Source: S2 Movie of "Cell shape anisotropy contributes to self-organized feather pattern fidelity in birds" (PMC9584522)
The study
The authors compare how feather follicle precursors (primordia) are arranged in the embryonic skin of several bird species. They measure the shape, density and movement of skin cells, and perturb cultured skin explants with a drug or by stretching.

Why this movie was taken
It is an untreated control in the live-imaging part, to be compared with drug-treated explants and with skin outside the patterning region. Dorsal skin from a membrane-GFP Japanese quail embryo (stage HH29) was placed dermal side down on a nitrocellulose filter and cultured at 37°C. The view is the first competent segment, a longitudinal strip of skin able to form primordia, and the analysis concerns the dermis. Single panel, greyscale: brightness is membrane GFP, outlining cells. Spinning-disk confocal, 25x oil objective, one image every 5 min, about 8 h in total (96 frames). No clock or scale bar is visible in the frames supplied; pixel size is not given. The long side of the frame is probably the antero-posterior axis, but this is not stated for the file.

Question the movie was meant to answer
How do dermal cell shape, cell movement and tissue organisation change over time in this region, if at all, and where?

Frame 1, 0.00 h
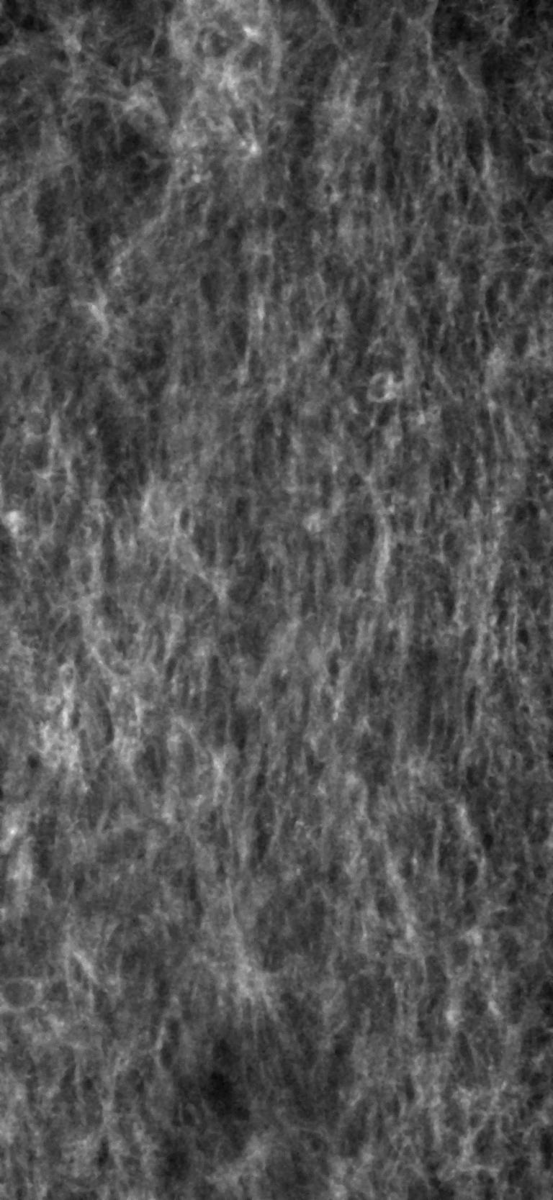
The tissue is embryonic quail dermis just before or during the onset of feather patterning. Loose mesenchymal cells lie in extracellular matrix beneath an epidermis. In bird skin generally, these fibroblast-like cells gather into dermal condensations under epidermal placodes. Signals between the two layers (FGFs, BMPs, EDA) and cell contractility together turn a uniform competent strip into spaced primordia. Crawling cells can pull on their neighbours and matrix, so their shape and alignment may bias where aggregates form. This untreated explant tests whether cells keep their shape and organisation or remodel them as they move.

At the start, the dermis is strongly anisotropic: membrane GFP outlines slender cells and processes, mostly parallel to the strip's long axis (probably antero-posterior). Order is not uniform. Near one end, a brighter patch has a rounder, less aligned mesh, possibly an early condensation. Toward the other end, processes fan out from a bright focus beside a dim area, as if cells were converging or under local tension there, although a single frame cannot show movement. The dim area may hold fewer cells or lie outside the focal plane. No regular row of compact, rounded aggregates is evident, so most of the strip appears aligned but not yet segmented into primordia.

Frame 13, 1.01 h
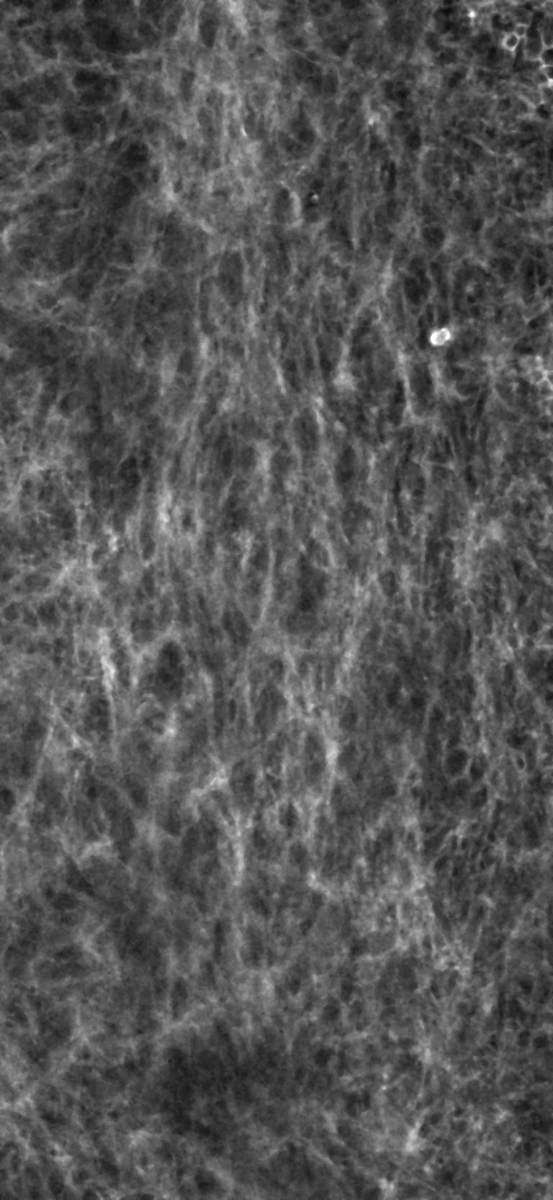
Dermal cells rearrange within minutes, while the tissue keeps its overall lengthwise grain. This is the behaviour of a motile mesenchyme whose order is maintained by the population rather than by fixed cells. In the middle of the strip, membrane-GFP processes gather into brighter strands that last roughly 20 to 40 minutes, bend or shift, then fade as others appear. These strands are probably neighbouring cells crawling and pulling along one another, though cells moving through the focal plane could contribute.

Alignment now looks weaker toward the lateral margins and near the dim area, where the mesh is more open and mixed in direction. The fan of processes beside that area has dispersed, so the convergence suggested earlier was not sustained. The bright patch at the other end has become more streaked lengthwise instead of compacting, which weakens its reading as an early condensation.

One cell outline becomes round and then disappears, possibly mitosis, but no daughters are visible. No primordium has formed.

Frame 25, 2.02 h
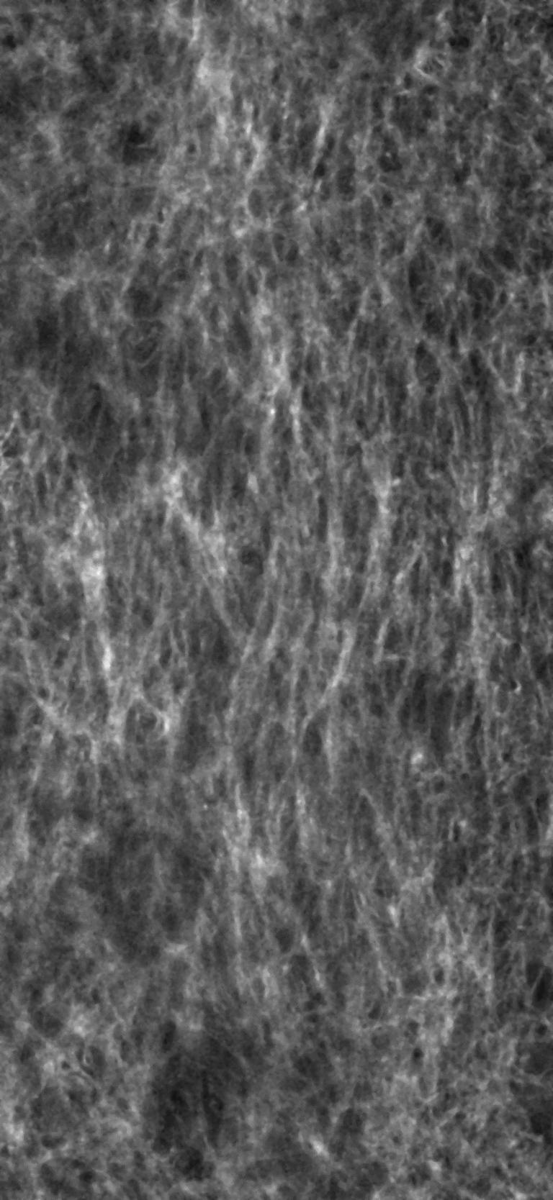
Dermal cells in the middle of the strip are drawing into longer, more continuous lengthwise files, so the tissue strengthens its anisotropy while its contacts turn over. From about 1.6 h, several processes converge on a bright node in an inverted V, which has loosened by 2.02 h. Nearby, a curved strand persists through the last 20 minutes. Motile cells that repeatedly attach, pull and release could produce this, although the step between 1.52 and 1.60 h may include a small focus change.

The gain in order is widespread: alignment also recovers along both margins that had loosened by 1.01 h, and least near the dim area. That area narrows and lengthens, and a second, rounder dim domain appears beside the central files, with processes curving around its edge. These could be cell-poor spaces or cells leaving the focal plane. They are not evidence of condensation, and no compact primordium has formed.

A bright, rounded pair of profiles is present at 1.01 h, absent at 1.09 h and seen several cell widths away at 1.18 h, then gone. It is probably loose cells or debris above the dermis, not a cell crawling within it.

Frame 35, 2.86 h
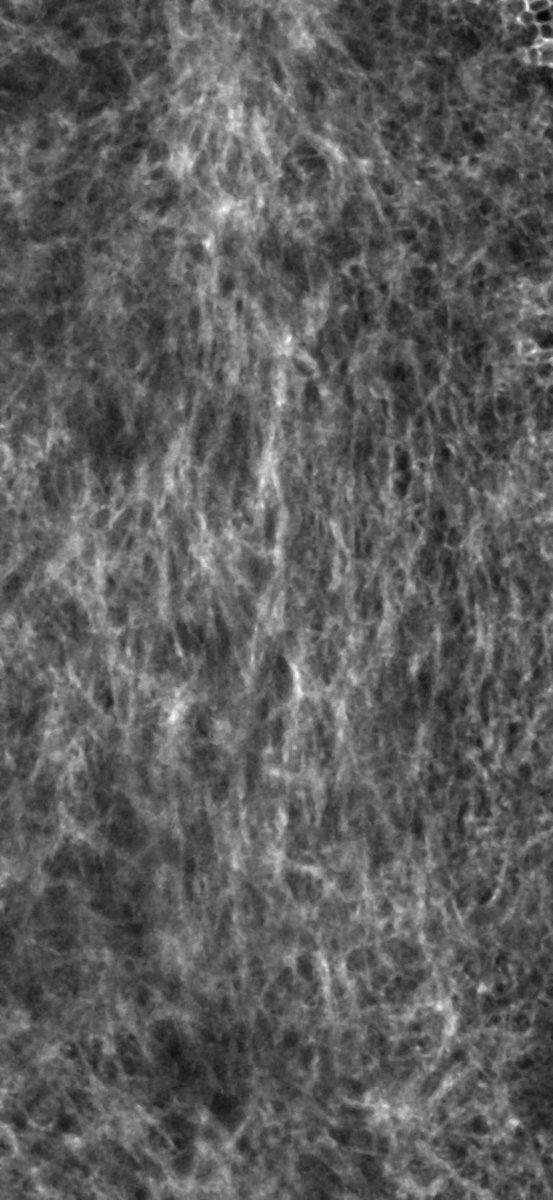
The dermis is becoming regionally different: central cells keep their lengthwise alignment, while order loosens toward both ends and along one lateral margin. Several parallel files in the middle give way to one dominant strand by 2.86 h, probably cells sliding together and pulling along a shared line.

Near one end, the bright patch broadens from about 2.4 h, and processes splay obliquely from its flanks. This could be cells drawn toward an early aggregate, but it has no compact, rounded border. A second bright focus with radiating processes appears near the opposite end by 2.6 h and is also only a candidate.

Along one margin, slender outlines give way to a rounder mesh. A corner there shows tightly packed polygonal outlines from 2.61 h, which look epithelial, so part of this apparent rounding may reflect a different tissue depth. The round dim domain noted earlier has lost its clear edge, so it was not a stable boundary.

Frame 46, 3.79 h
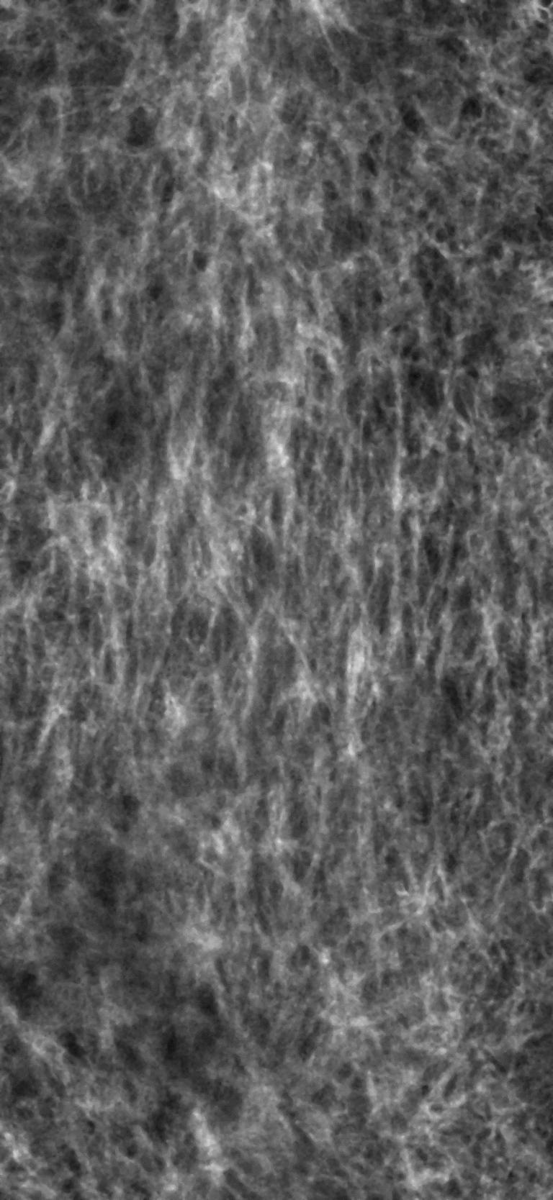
Central dermal cells now share the lengthwise alignment across more of the strip instead of concentrating it in one line. The dominant strand at 2.86 h loosens by about 3.2 h, and from 3.37 h many slender parallel files span the middle, reaching toward the margin that had looked rounder. The strand was therefore another transient arrangement. Probably cells keep exchanging partners while neighbour contacts or aligned matrix preserve their common direction.

Neither candidate aggregate matures. The patch at one end becomes streaked, then diffuse by 3.79 h, and the radiating focus at the other disperses into an open mesh. The dim area there spreads obliquely toward one margin, through cell loss or tissue tilt. The polygonal cells in the corner mostly slide out of view, because the whole tissue creeps toward that end and outward.

Near a lateral margin, long diagonal processes cross at 3.20 to 3.29 h where, by 3.37 h, a cell forms a large, smooth ring that keeps thin processes on opposite sides. It shrinks at 3.70 h and is gone by 3.79 h. Mitotic rounding is plausible: mouse dermal cells also round for division, sometimes keeping their processes (PMC10553821). No daughters are resolved.

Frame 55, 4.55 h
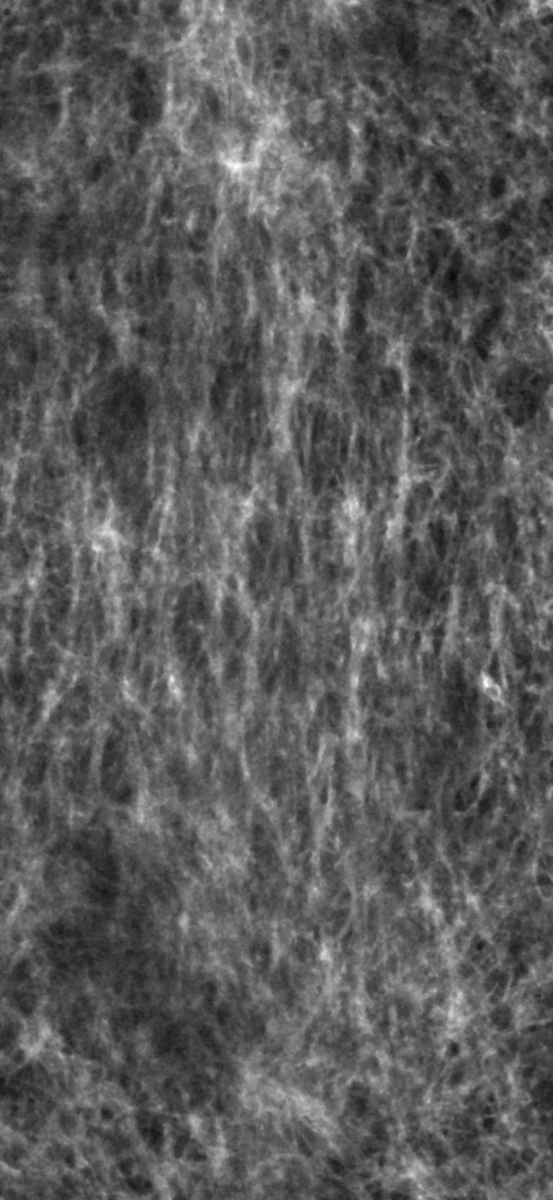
The strip begins to stretch along its aligned axis while its dermal cells keep regrouping. Tissue at the end carrying the earlier bright patch now moves outward about three times faster than tissue beside the dim area, which lengthens the stretch between them by roughly 3% per hour. Pulling by the patch or spreading of the explant could do this; the movie measures motion, not force.

Contacts still turn over within it. An arch of processes beside the central files at 3.87 h narrows into a dense lengthwise strand by 4.04 to 4.29 h, forks at its tip by 4.38 h and loosens by 4.55 h. This half-hour life matches earlier strands, and slender parallel files still span the middle. The mesh along the adjoining margin stays open and mixed in orientation.

The patch that was diffuse at 3.79 h is bright again by 4.04 h and holds a sharper focus at 4.55 h, with files running toward it. Local cell crowding is plausible, but it has no rounded border and is not yet a primordium. At the other end, processes bundle obliquely along the edge of the dim area, possibly aligning with this boundary.

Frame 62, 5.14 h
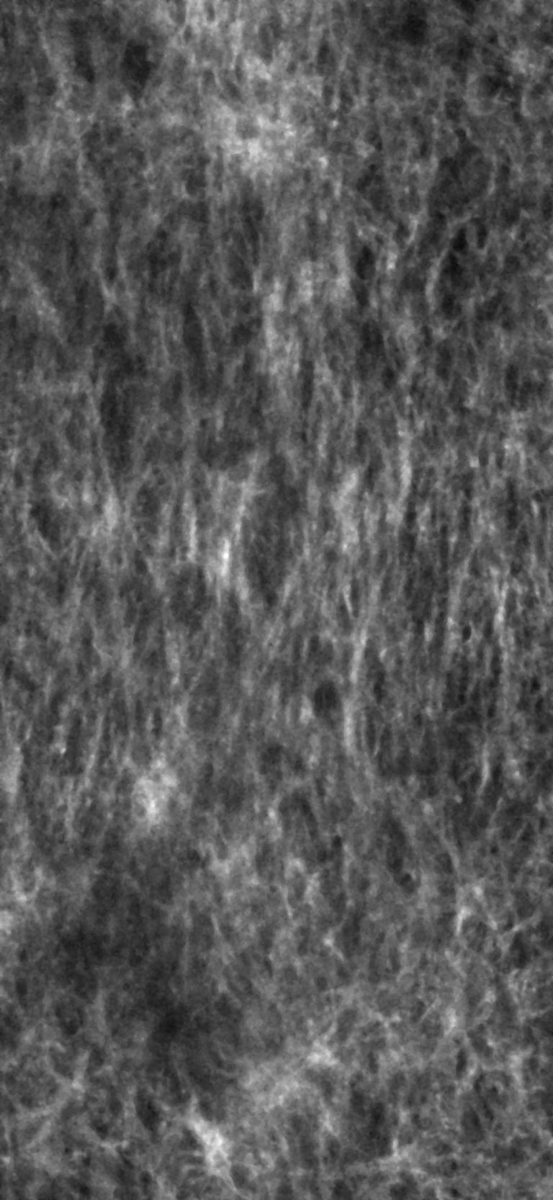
Dermal cells near the dim area are now forming small local foci, while the middle of the strip keeps its lengthwise order and goes on lengthening at about 3% per hour. At the dim area's outer end, a star-shaped focus is first clear at 4.72 h, then brightens and sends out radiating processes through 5.14 h. A second, more compact cluster forms on its central side from 4.72 h, loosens around 4.97 h and brightens again. Cells pulling on neighbours and matrix could produce such nodes, but both are small and lack a rounded border, so neither is yet a primordium.

The bundle beside the dim area swings to a different oblique angle, so cells there do not hold a fixed alignment with the boundary. At the opposite end, the bright patch persists but is carried outward together with the tissue around it, and its sharp focus softens by 5.14 h: crowding may persist there without tightening. Between these ends, parallel files continue to exchange strands, and the rounder dim domain narrows lengthwise, as expected if a cell-poor space is drawn out with the stretching tissue.

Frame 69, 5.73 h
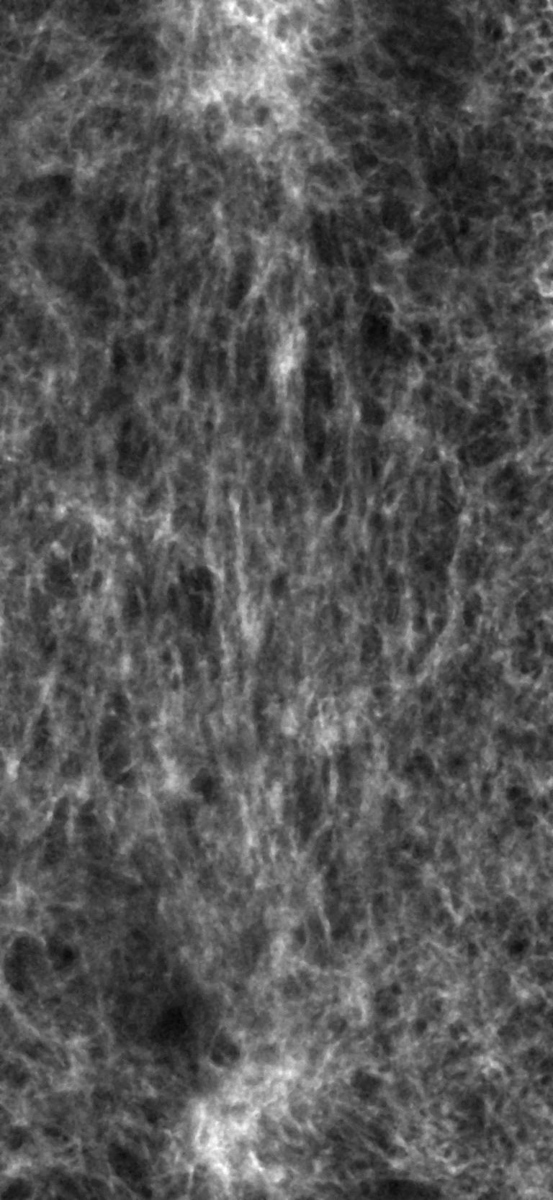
Dermal cells are crowding at the two ends of the strip while the aligned tissue between is stretched: the patch end still moves outward two to three times faster than the dim-area end, so the strip keeps lengthening at about 3% per hour. Beside the dim area, the oblique bundle shortens from 5.22 to 5.64 h and rounds up close to the star-shaped focus. The bright area there is already growing before 5.64 h, when the two nodes are still distinct; at 5.73 h they appear as one broad patch with radiating processes. Cells pulling on neighbours and matrix could bring such nodes together. The opposite patch persists and also looks brighter at 5.73 h. Both could be early condensations, but neither has a rounded border.

The compact cluster on the dim area's central side instead becomes diffuse by 5.56 h, so it was transient.

The sudden change to an open, rounder mesh at 5.73 h affects the whole field within one step, so it reflects a different depth, not rapid cell rounding. The final joining of the nodes and the brightening of both patches are therefore partly optical. A faint ring-like cell at 5.56 to 5.64 h, possibly mitotic, is lost at this step without visible daughters.

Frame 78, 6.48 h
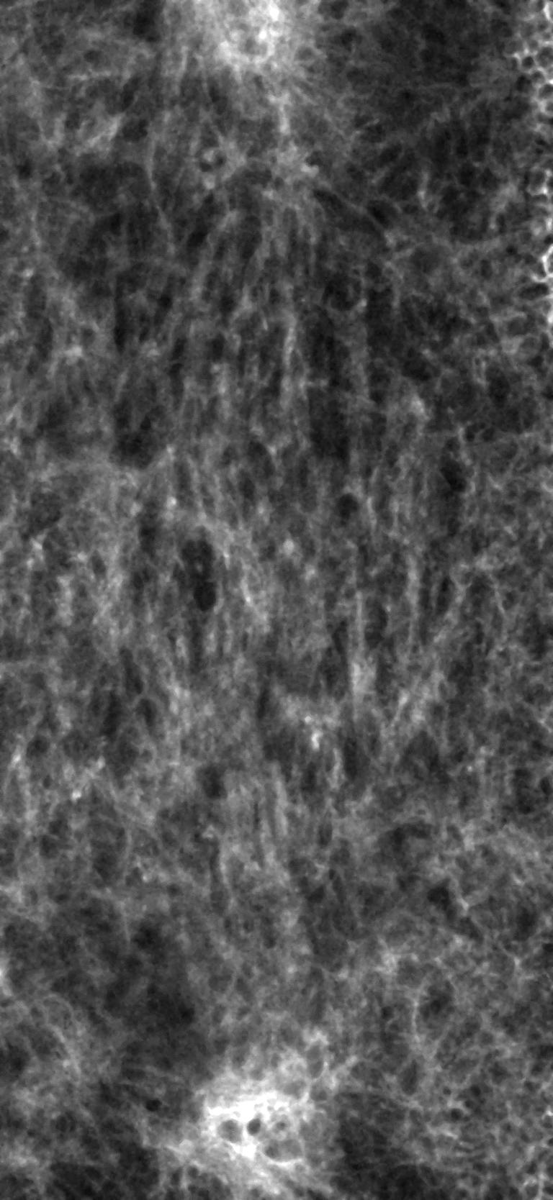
Dermal cells are tightening into a compact aggregate beside the dim area, now the strongest candidate for an early condensation. From 5.89 to 6.48 h the patch there brightens at nearly constant size, which fits compaction, and it has long outlasted the earlier half-hour strands. From 6.23 h, rounded outlines appear within it, and by 6.48 h several lie in a bright membrane-GFP mesh with processes radiating outward. Cells probably lose their elongation as they crowd together. The tissue around shows no net flow toward the aggregate, so any recruitment is either by individual cells or from close by. Some of the round cells could be in mitosis, but no divisions are visible.

The opposite patch is carried partly out of view as that end keeps moving outward, so its smaller visible area does not show contraction. Files fan into what remains by 6.48 h. Between the two, lengthwise files persist and the strip still lengthens. The bright strand nearest that patch holds until about 6.15 h, then thins into separate files.

Polygonal, epithelial-looking outlines are clear along the margin near this second patch by 6.48 h, so a depth change may sharpen some of these contrasts.

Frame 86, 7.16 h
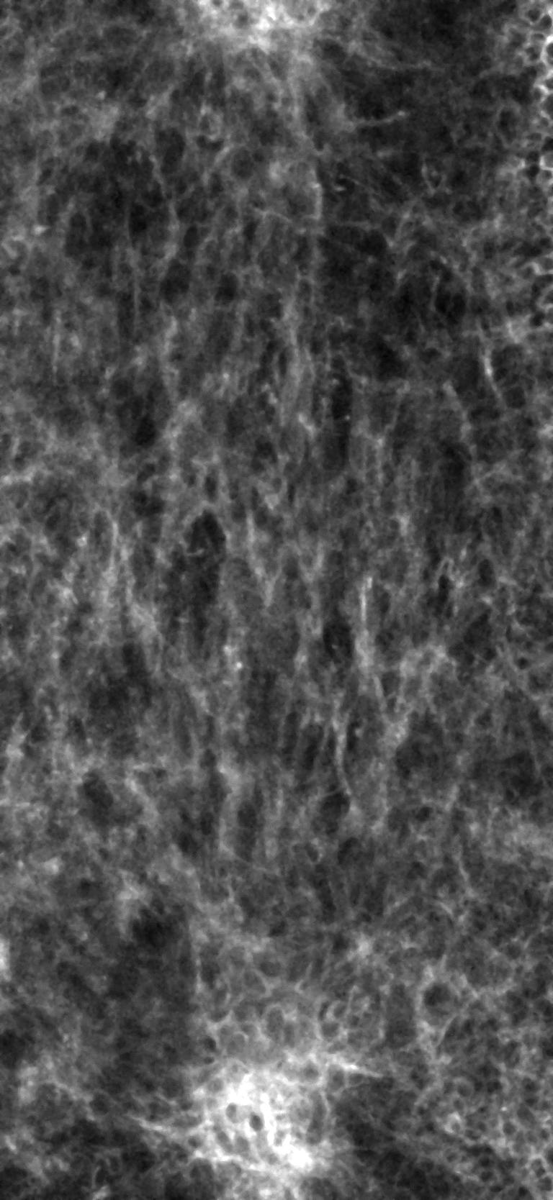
The aggregate beside the dim area is maturing into a probable dermal condensation, while the tissue between the two ends stays aligned. From 6.74 h it takes on a rounder border, and by 7.16 h its bright area is about 1.5 times that at 6.48 h, with small rounded outlines filling much of it and tapered processes reaching from both flanks. Crowding probably shortens the cells inside. One small, dark round profile holds its place throughout, while its neighbour changes shape and loses its outline by about 6.99 h. The lasting profile is less than half the width of the large ring-like cells seen earlier and does not divide, so it is unlikely to be in mitosis. Rounded outlines also spread along the aggregate's central side, through recruitment or because a tilted plane now cuts the overlying epidermis.

The opposite patch drifts further out of view, with files still fanning into it. A strand leading from it strengthens until about 6.9 h, then loosens, and lengthening of the strip slows to less than half its earlier rate. In mid-strip, two lens-shaped dark gaps lie between lengthwise files, one crossed by fine processes; separation of aligned cells under tension or low cell density could explain them.

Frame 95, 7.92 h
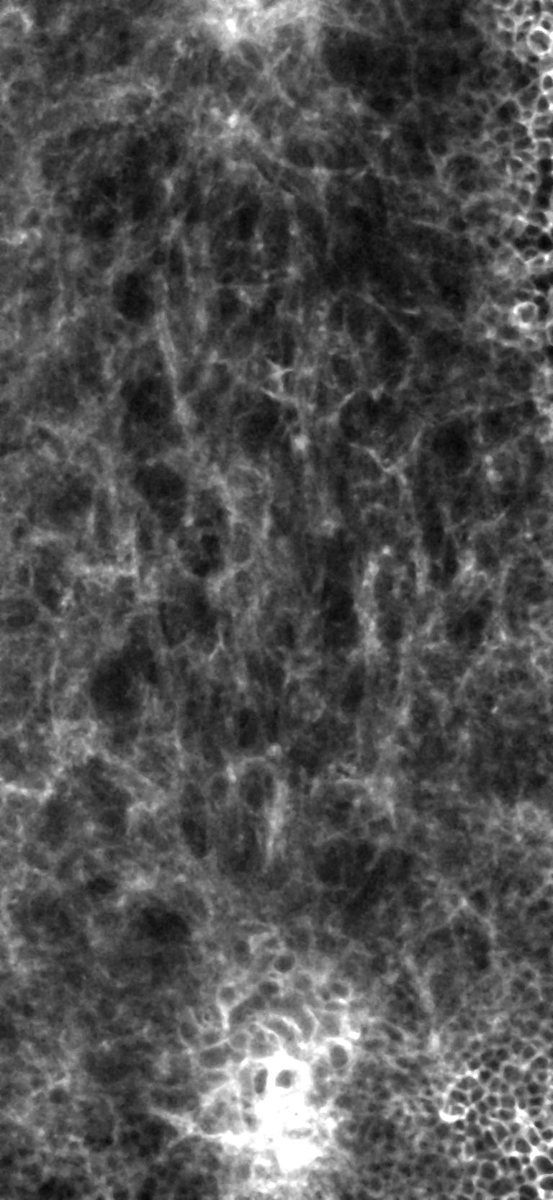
The aggregate beside the dim area has become a two-zone structure, the movie's best case for a forming dermal condensation. Its core brightens until much of it saturates by 7.92 h, which hides the cell borders there. On its central side, rounded cells become distinct from 7.41 h, and by 7.92 h several curve around the core as arcs. Crowding around a compact core could bend its neighbours. These collar cells are only about 1.3 times wider than the nearest polygonal margin cells and overlap with them in size, so they could be rounded dermal cells or placode cells. In chick explants, condensate cells first move in the skin plane and later toward the epidermis (PMC13226717), so vertical movement could also bring new cells into this plane.

Just beyond the collar, a dim zone appears from about 7.41 h, perhaps depleted by recruitment. Lengthening of the strip has almost stopped. Mid-strip alignment weakens by roughly a quarter from 7.41 to 7.83 h, and rounder gaps appear by 7.92 h; processes still fan from the opposite patch. Epithelial-looking polygons at the margins sharpen and fade between successive images and are strongest at 7.92 h, so changing depth contributes to this loosening.

